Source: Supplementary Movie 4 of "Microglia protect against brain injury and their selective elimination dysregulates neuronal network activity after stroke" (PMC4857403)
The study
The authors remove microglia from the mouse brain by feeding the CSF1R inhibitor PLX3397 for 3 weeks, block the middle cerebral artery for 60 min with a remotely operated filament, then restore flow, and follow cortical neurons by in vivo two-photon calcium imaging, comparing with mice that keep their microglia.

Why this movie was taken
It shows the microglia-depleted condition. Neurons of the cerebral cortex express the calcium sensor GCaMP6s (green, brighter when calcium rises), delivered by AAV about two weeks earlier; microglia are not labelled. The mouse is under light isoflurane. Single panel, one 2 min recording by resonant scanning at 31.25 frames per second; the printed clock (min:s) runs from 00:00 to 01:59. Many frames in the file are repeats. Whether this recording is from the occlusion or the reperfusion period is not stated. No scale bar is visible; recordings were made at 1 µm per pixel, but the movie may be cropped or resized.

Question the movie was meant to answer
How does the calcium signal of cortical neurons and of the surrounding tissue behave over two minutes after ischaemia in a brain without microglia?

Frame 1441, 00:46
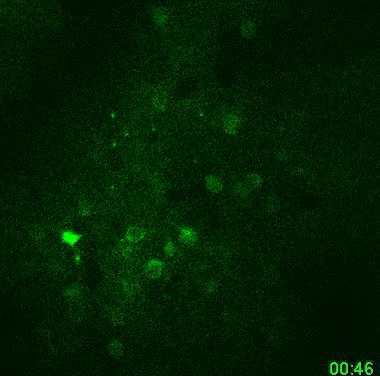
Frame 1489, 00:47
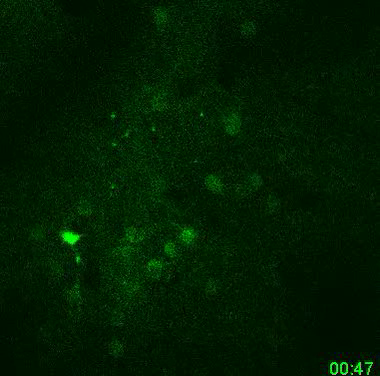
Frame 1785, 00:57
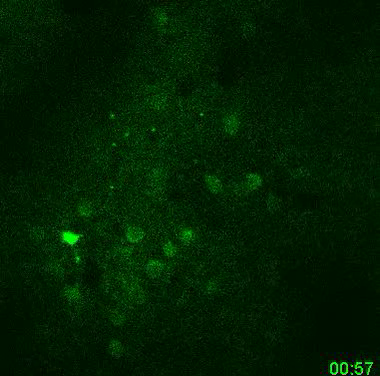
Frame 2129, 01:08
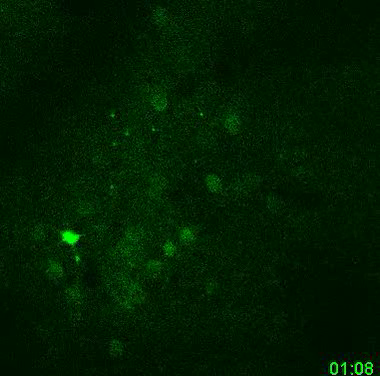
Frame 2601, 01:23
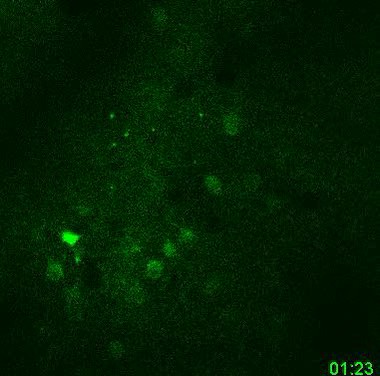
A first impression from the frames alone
Recruitment is not ordered by bout size: the largest neuropil bouts skip the neurons that answered earlier, weaker ones. Frames: both ring cells fire repeatedly between about 00:46 and 01:01. The lower one makes its biggest event near 01:16, when the neuropil rises only 6 to 7% (from the notes). During the strongest bouts (01:31 to 01:45, up to about 20%) neither cell forms a clear ring, while a different set lights up: the lower upper-right neuron, the soma above the central neuropil, the crescent and the oblique process. The lower ring cell fires again at 01:56 in a medium bout. Inference: the bouts may arrive through different inputs, or a cell may become refractory or inhibited after a large event, so neuropil amplitude is not a simple gain for all cells. A small sideways slide at 01:26 to 01:29 just precedes the switch, and an accompanying depth shift could contribute, although the left-hand cell of the pair stays level and the lower ring cell returns.

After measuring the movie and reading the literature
Big cortical bursts skip some previously active neurons
In one recording from a mouse brain without microglia after stroke, two neurons that had joined earlier, weaker bursts of activity stayed silent during the strongest ones while others fired, which fits the irregular way cortical neurons are known to join bursts, though the cause was not tested.

The first reader saw correctly. Two ring-shaped neurons joined 7 and 5 of 16 bouts outside the strong block and none of the 4 inside it. The lower ring made its largest response, 109%, at 76 s, when neuropil peaked at 8%. At 91-105 s, with neuropil up to 24%, the rings averaged 2% and -4% while all four named late units rose; the lower ring then returned to 55%. This survives drift correction, and unsubtracted traces agree. Ring outlines stay visible through a slide under one pixel, though a small depth shift cannot be measured in one plane.

The cause is untested. There is no replicate, no electrical record and no comparable movie with microglia. Movies 1, 5 and 6 could not test it.

The title is too broad. Across 20 bouts and 24 units, larger bouts recruit more units (rho 0.49, p 0.040; 0.61, p 0.009 by onset), although two weaker bouts reached 10 units and the largest only 8. What fails is one gain for every cell. Is the rings' silence unusual? By the deconvolved measure, no: 13 of 24 units are silent, the chance median, and 4 often-active units are silent where 4 are expected (p 0.59). By onset rises it is borderline: 2 often-active units are silent (p 0.13), and silence in a cell with 7 hits elsewhere has p 0.029. I therefore hold ordinary sparse recruitment at about 65%.

Competing groups remain possible. The late units co-vary outside the late block, but only through the opening seconds, and their opposition to the rings then disappears. Reduced responsiveness after a large event also remains possible: 12 of 17 units respond less afterwards and 5 more, short of significance. My earlier argument that the lower ring fires again within seconds is withdrawn; those were small shoulders on a decay. Subgroups do exist, since pair correlations are wider than chance.

The source paper's Fig. 4a shows different neurons peaking in different bouts, and Supplementary Fig. 11 shows uneven responses to LFP-linked bursts before KCl; I found no analysis of membership. The nearest opened paper, PMC13333928, reports sparse, changing membership of isoflurane bursts, with recall falling over time. What is left is the setting and two cells in one block. Nothing here ties the pattern to microglia or ischaemia.

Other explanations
1. Different inputs or competing groups (about 18%). For: over the full movie the four late units co-vary (0.54) and oppose the rings (-0.24); p 0.029 above. Against: the set was chosen after seeing the block; at 0-89 s co-variation is 0.23 (p 0.006), at 15-89 s it is 0.05 (p 0.19), and opposition vanishes (-0.05, p 0.22; +0.13).
2. Reduced responsiveness or inhibition after a large event (about 10%). For: both rings have no new onset for 27 s after their largest event. Across 17 testable units, hits after the largest event are lower in 12 and higher in 5 (mean 0.15 against 0.20; sign test two-sided p about 0.14). I withdraw my first counter-argument: the lower ring's 79.4 and 82.5 s 'events' are shoulders of 8.2% and 3.3% on a decay. Against: the upper-right cell rises again within the block (129% then 42%). Not excluded.
3. Focus or lateral drift (about 5%). For: small slide, one fading dot, upper-ring correlation 0.74. Against: outlines persist, neighbours steady, lower ring returns.
4. Neuropil subtraction or cell damage (about 2%). Unsubtracted traces agree; damage is not excluded for the upper ring, silent from about 80 s.

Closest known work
Nearest: PMC13333928 (opened, passages): isoflurane burst suppression in mouse cortex. Same: most neurons do not join all events (about 50-60% respond fewer than five times), new and recalled neurons mix, recurrence falls with interval. Differs: no stroke or microglia depletion in the passages read, cortex-wide, ECoG-defined bursts; no test of the strongest bouts in those passages. Left as new: only the setting (post-ischaemic, microglia-depleted) and two cells missing the strongest block.
PMC4338011 (opened, passages): isoflurane raises pairwise correlations, which stay low (0.034).
PMC4830828 (opened, passages): deep isoflurane synchrony in layer 2/3.
PMC5519560 (abstract opening): neuropil more reliable than nearby somata.
PMC11060715 (abstract opening): neural assemblies after photothrombotic stroke, awake mice.
PMC8376248 (abstract opening): stable and transient cortical ensembles.

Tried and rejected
Duplicate frames: none in the every-7th sample. Replay of 0-6 s at 98-105 s: r 0.11, p 0.28. Membership clustered in time: bout permutation p<0.001 (deconvolved) but p 0.074 (rises), and circular shifts keeping each cell's persistence p 0.35; coordinated drift not supported. A check's late set included units picked afterwards, so a check replaces it. Shift nulls in checks included the silent block itself (0.40, 0.50; joint 0.24); a check excludes it (0.40, 0.24). Claim that the lower ring fires again 4 and 7 s after its maximum: withdrawn.

